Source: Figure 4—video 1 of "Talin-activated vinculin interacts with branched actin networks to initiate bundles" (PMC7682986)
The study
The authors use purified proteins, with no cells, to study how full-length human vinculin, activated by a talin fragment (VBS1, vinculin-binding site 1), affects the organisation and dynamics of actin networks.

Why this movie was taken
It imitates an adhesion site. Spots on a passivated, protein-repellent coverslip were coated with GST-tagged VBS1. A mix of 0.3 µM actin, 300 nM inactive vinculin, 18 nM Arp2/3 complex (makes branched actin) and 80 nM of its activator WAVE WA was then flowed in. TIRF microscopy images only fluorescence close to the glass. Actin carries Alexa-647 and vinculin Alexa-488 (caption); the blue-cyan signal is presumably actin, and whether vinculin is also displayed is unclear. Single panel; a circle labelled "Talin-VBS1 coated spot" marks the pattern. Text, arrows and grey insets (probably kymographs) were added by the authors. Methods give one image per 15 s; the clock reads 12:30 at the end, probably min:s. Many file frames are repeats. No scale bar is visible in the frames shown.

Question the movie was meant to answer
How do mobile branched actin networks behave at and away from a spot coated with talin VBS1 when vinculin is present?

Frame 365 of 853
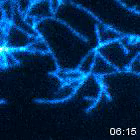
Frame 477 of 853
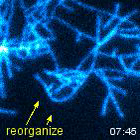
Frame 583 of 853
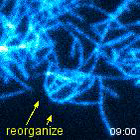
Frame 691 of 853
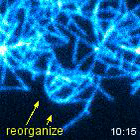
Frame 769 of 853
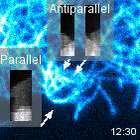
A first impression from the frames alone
A second immobile actin hub lies away from the labelled spot. Seen: the side arm still swings at 01:30. From about 03:00 its far part lies along nearly the same line, thickens, and ends in an intense node that scarcely moves while branches around it rearrange. The notes treat only the junction on the other side as stationary off the spot. Inference: the arm may be caught on a neighbouring VBS1 spot outside the crop, stuck nonspecifically, or held by a dense branched network. This matters because anchorage at a second place would restrain the network from both sides and weaken the comparison between actin on the spot and free actin.

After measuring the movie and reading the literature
A second fixed actin hub beside the spot
In this one movie, a separate branched actin network at the edge of the picture, about 7 micrometres from the talin-coated spot, keeps its root in place for over ten minutes, and what holds it is unknown, though one network in the talin-free control also stayed put for about six minutes.

What cannot be tested comes first. The uncropped field, the other spots' positions and a vinculin time series are missing, so the cause of anchorage stays open. This is one hub in one movie.

The hub is real and still. Its row of maximum stayed within 4 px in 43 of 43 images from 2:00, SD 0.6 px, and at y 47-50 in 47 of 47 from 1:00. The off-spot junction on the right moves more. In actin alone, the steadiest strip scored 76% of 17 images. The hub lies on the crop edge and part of it saturates from about 6:15.

The first reader's account of its origin is wrong in part. A separate filament lay there at 0:00 and kept its line for four images. The captured arm touched it at 1:15, let go, and rejoined from 1:45; the line then brightened about threefold, though by eye it parts at 4:45. The anchor came before the link.

The one vinculin still shows no excess at the hub: 62.7 against background 70.5, SD 7.1, while a strip inside the spot's rim reads 147. That argues against a coated spot inside the crop, but not one just outside. The BSA array's spacing would place the nearest dot several micrometres away if the orientation were the same, which is unknown.

The talin-free control helps less than I first thought. My early tracks there had locked on the drawn circle and are withdrawn. With the circle masked, one of three networks kept its root for 24 of 25 images, about six minutes, then could not be followed (28 of 43 overall). A second gave no steady track, and the third was not tracked. So talin is not needed for a root to hold for minutes, but nothing without talin matched this hub. A node with soluble activated vinculin held, then hopped.

Restraint from both sides is not shown: trunk wobble went from 0.73 to 0.63 to 1.54 px after lasting contact, with about 5 px of movement toward the hub. What survives is modest: at least one network off the labelled spot was not freely mobile, so immobility alone does not mark a catch by the labelled spot.

The paper does not mention the hub, and Figure 4B is cropped inside it. It reports limited non-specific recruitment and transient interactions with BSA dots. I put non-specific sticking at about 40%, a neighbouring dot 35%, entanglement 13%, off-spot vinculin 10% and artefact 2%.

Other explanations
Neighbouring VBS1 spot outside the crop (about 35%). For: fixed from the start, stiller than any no-talin case measured. Against: no vinculin at the left edge; with the BSA array's spacing (10.3 um in rows, 11.3 um diagonal, measured on the figure) and the same orientation, the nearest dot centre is about 53 px away (dot radius about 20 px). A rotated array (about 41 px) or an off-crop hub keeps it possible. || Size and entanglement only, no surface bond (about 13%). For: a dense actin-alone node slowed late; methylcellulose in buffer. Against: the filament was still at 0:00-0:45 while sparse. || Activated vinculin away from coated spots (about 10%). For: the arm line brightens and persists; actin-alone is less steady. Against: no vinculin at the hub in the one still; branching also brightens the arm; the arm parts. || Tracking or display artefact (about 2%): two independent measures agree, and no overlay lies there.

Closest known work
Nearest: PMC7682986 (opened; source paper), which reports limited non-specific recruitment and transient interaction of branched networks with BSA dots. What is left as new is only an undescribed fixed hub in its VBS1 movie, off the labelled spot. PMC2538570 (opened, passages): Arp2/3 with fascin makes dense asters and stars; similar dense hub, different crosslinker, anchoring not tested in the passages read. PMC11532549 (opened, passages): talin-vinculin complexes deliberately adsorbed non-specifically to PLL-PEG glass hold and nucleate filaments; no Arp2/3 network. PMC7384861 (not opened, abstract only): talin-vinculin-actin on membranes.

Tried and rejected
My first BSA tracks locked on the authors' drawn circle (rim at x about 108), so their 9-minute stillness is an artefact and is withdrawn. With the ring excluded the follower stayed near the root at first, then jumped inside the circle: SD 2.4/6.1 px with radius 8 and 2.6/8.2 px with radius 12. A strip left of the rim shows the root at y 130-134 in 24 of the first 25 images (12:00-18:00), 28 of 43 overall; other BSA strips scored 12%, 26% and 79%, the last crossing the dot. BSA clip 1 gave no steady node. In actin-alone, node A was first mistracked and redone; node B's marker sat off the bright node and is not used. Node A's large steps may include jumps between features. Tug-of-war test: trunk x SD at y=50 was 0.73 px (0:00-1:30), 0.63 px (1:45-4:00) and 1.54 px (4:15-6:30, including drift), so no drop in wobble; the trunk moved about 5 px toward the hub, not separated from growth or drift. Persistence maps show other persistent points late in the movie, so the hub is not the only one.

